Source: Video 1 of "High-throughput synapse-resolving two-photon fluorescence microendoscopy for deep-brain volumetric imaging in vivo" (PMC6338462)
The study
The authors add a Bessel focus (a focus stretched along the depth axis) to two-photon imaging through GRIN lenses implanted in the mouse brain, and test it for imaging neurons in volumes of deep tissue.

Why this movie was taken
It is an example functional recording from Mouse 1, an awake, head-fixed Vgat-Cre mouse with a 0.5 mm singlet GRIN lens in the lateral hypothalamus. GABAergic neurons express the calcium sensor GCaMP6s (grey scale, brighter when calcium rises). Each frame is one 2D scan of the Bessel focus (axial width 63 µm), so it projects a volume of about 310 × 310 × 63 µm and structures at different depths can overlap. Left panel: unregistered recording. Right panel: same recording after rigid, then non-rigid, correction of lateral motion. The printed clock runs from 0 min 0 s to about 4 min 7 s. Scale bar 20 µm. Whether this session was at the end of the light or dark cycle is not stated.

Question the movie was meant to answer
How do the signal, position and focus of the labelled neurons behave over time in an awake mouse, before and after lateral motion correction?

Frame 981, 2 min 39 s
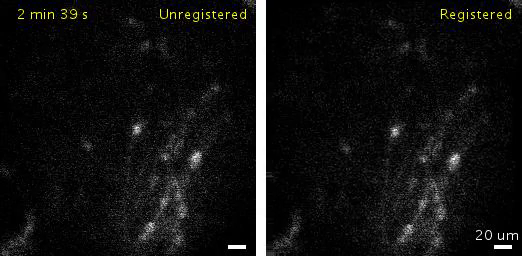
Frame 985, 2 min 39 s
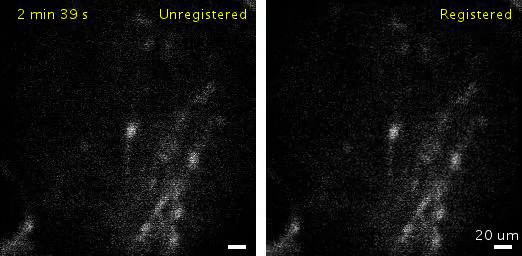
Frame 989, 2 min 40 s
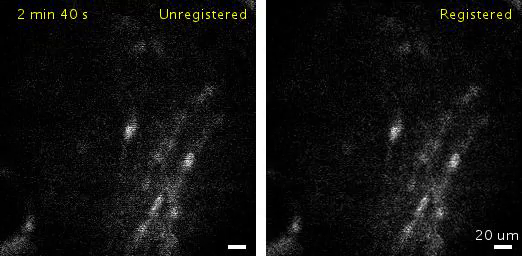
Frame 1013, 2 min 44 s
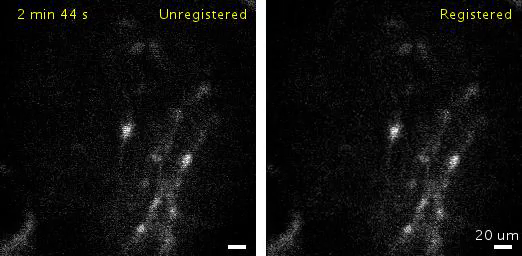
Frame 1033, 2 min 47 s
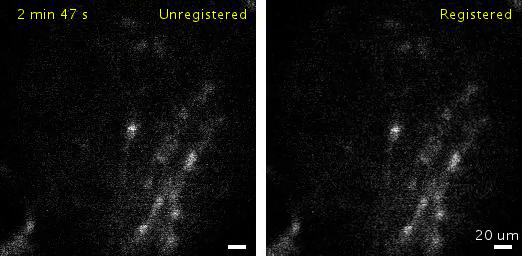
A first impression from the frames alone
A normally dim cell flashes at the peak of the largest jolt and fades again within about 0.6 s. Seen: at frame 981 a compact body left of the left-hand soma stands out in both panels. It is not evident at frame 961, only barely visible at 985, and not distinct at 989. A faint mark lies at nearly the same tissue position in some earlier frames (for example 481, 524 and 743), so it is probably a resident cell. The notes do not mention it. Known: GCaMP6s takes a second or more to decay, so a rise and fall this brief is hard to explain by calcium alone. Inference: the tissue may have moved in depth during the jolt, bringing a cell from the edge of the 63 µm focus into stronger excitation. In the same frame the spot by the dim oval and the fork's parts look more distinct while the link is weak, which fits a changed depth. This would be direct evidence of axial movement that lateral registration cannot remove. It weakens the claim that focus never changes, although it does not undo the sustained rise that follows.

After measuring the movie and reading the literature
A dim neuron flashes when the brain jolts
At the largest brain jolt in this recording one dim neuron nearly triples in brightness for about half a second, probably because the tissue moved rather than because the cell fired, but whether it moved in depth was not measured.

The depth of the tissue was never measured here, so the central inference, axial movement, remains untested. What can be checked is the flash and its link to movement.

The flash is real. A resident dim cell rises 2.8 to 2.9 fold at frame 982, when the tissue is shifted 8 px, the largest shift recorded. It is the most extreme of about 28,000 body-frames, in my registration and the authors'. It is 1 of 67 bodies and 1 jolt; at seven other displaced samples the same cell averages 1.25x, with no rise at two of them.

The first reader's timing argument does not hold by itself. A tail lasts about 1.5 s, and the decay fits GCaMP6s with a half-time near 0.55 s while the surrounding population also rises. A calcium transient at this jolt is not excluded.

Video 2 gives the better evidence for movement. One site among 66 bodies brightens about 2-fold at both jolt groups, is at baseline in the first sample after return, and brightens again when the tissue moves again. It was picked on the first jolt and stays among the top three of 66 on the second. It also brightens in some still frames, so it has other fluctuations too.

I then tested the simplest alternative to depth. This GRIN lens dims towards its field edge (Fig. 2A), so a cell pushed inwards should brighten. That model predicts the Video 2 bodies as a group with slope 1.0, so sideways movement does alter brightness there. It predicts only 1.28x for the Video 2 site, which rises 2.20x, and 1.11x for the Video 1 body, which rises 2.81x. Something more is needed: movement in depth, tilt, or activity.

Depth colours in Fig. 10 are mixed. The Video 2 site is coded deep, but three of four deep-coded cells there do not brighten, and the Video 1 body is coded mid-depth. Thus 'a cell at the edge of the focus' is not supported for the cell in question. No body passes correction for the number tested.

The paper reports none of this. It cites these two videos as free of axial motion artefact. Depth-motion artefacts are known with ordinary foci (PMC7318612). What is left as new is a narrow caution: jolts can leave brief, registration-resistant flashes in single cells even with a Bessel focus. A calcium-insensitive red marker would decide it.

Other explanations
1. Brief calcium transient at the jolt, about 20% for Video 1. For: the decay fits a 0.55 s half-time (chi2 4.3 over 7 samples), while a single-sample flash leaves a tail chi2 of 14.1; field mean rises 23.6 (979), 27.6 (982), 31.7 (988). The Video 2 site also brightens 1.9 to 2.2 fold in still frames 419 and 599. Against: one such event in 4 min, at the biggest jolt; abrupt offsets in Video 2. A mix of both is compatible.
2. Lateral shift through the GRIN field falloff, as the whole cause: about 15%; as a contributor, shown in Video 2. GRIN No. 10 has a 310 µm field defined by signal falling to 10% at its edge (Fig. 2A). A falloff model predicts the Video 2 changes across the other bodies with slope 1.0 (rho 0.45, p = 0.00015), and bodies on the left brighten more (rho -0.45). Against as sole cause: it predicts 1.11x for the Video 1 body (seen 2.81x) and has no relation at frame 982 (rho 0.02); in Video 2 it predicts 1.28x for the site (seen 2.20x), while (23,175) and (55,182) do not brighten. Within small shifts the Video 1 body rises 0.66 units per px, predicting +5.3 of the +16.2 seen.
3. Scan distortion or misregistration: about 4%. Row strips shift unevenly, 6 to 9 px, at 982, but both registrations agree.
4. Noise: under 1%.

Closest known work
Nearest: PMC7318612 (opened). Same: in awake mice z-motion makes some regions brighten and others dim with running. Differs: ordinary focus, cortical synapses, depth measured; it mentions Bessel elongation as a way to reduce the artefact.
PMC4032997 (opened): Bessel signal is stable over a longer z range and needs a line long enough for the motion; cultured or fixed cells.
PMC7693336 and PMC13282114 (opened): say micron-scale axial motion gives no or minimal artefact with Bessel; blood vessels. PMC10807873 (opened): a degree of resistance to axial displacement.
Left as new: jolt-linked flashes of single cells through a GRIN lens under a Bessel focus, in the very movies cited as free of axial artefact. Not found in the searches.

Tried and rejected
Global gain change: rejected. Narrower body at 982 as proof of sharper focus: other somata are also narrower in single frames than in the average. Fork and red spot as depth evidence: the spot rises 1.34x at 982 but averages 0.91x at the other jolts. Depth rule from Fig. 10 colours: not supported. Lateral falloff as sole cause: too small. Fixed-pixel Z maps: in Video 1 dominated by labels and field edges; in Video 2 the top pixels lie elsewhere, and body-level tracking was used instead. Displacement and brightness of the Video 2 site over all frames: no correlation (rho 0.03, p = 0.55); the link is confined to the large jolts. Jolt response of bodies is only moderately repeatable: rho 0.36 between the two jolts in Video 2, 0.28 between 982 and other jolts in Video 1.

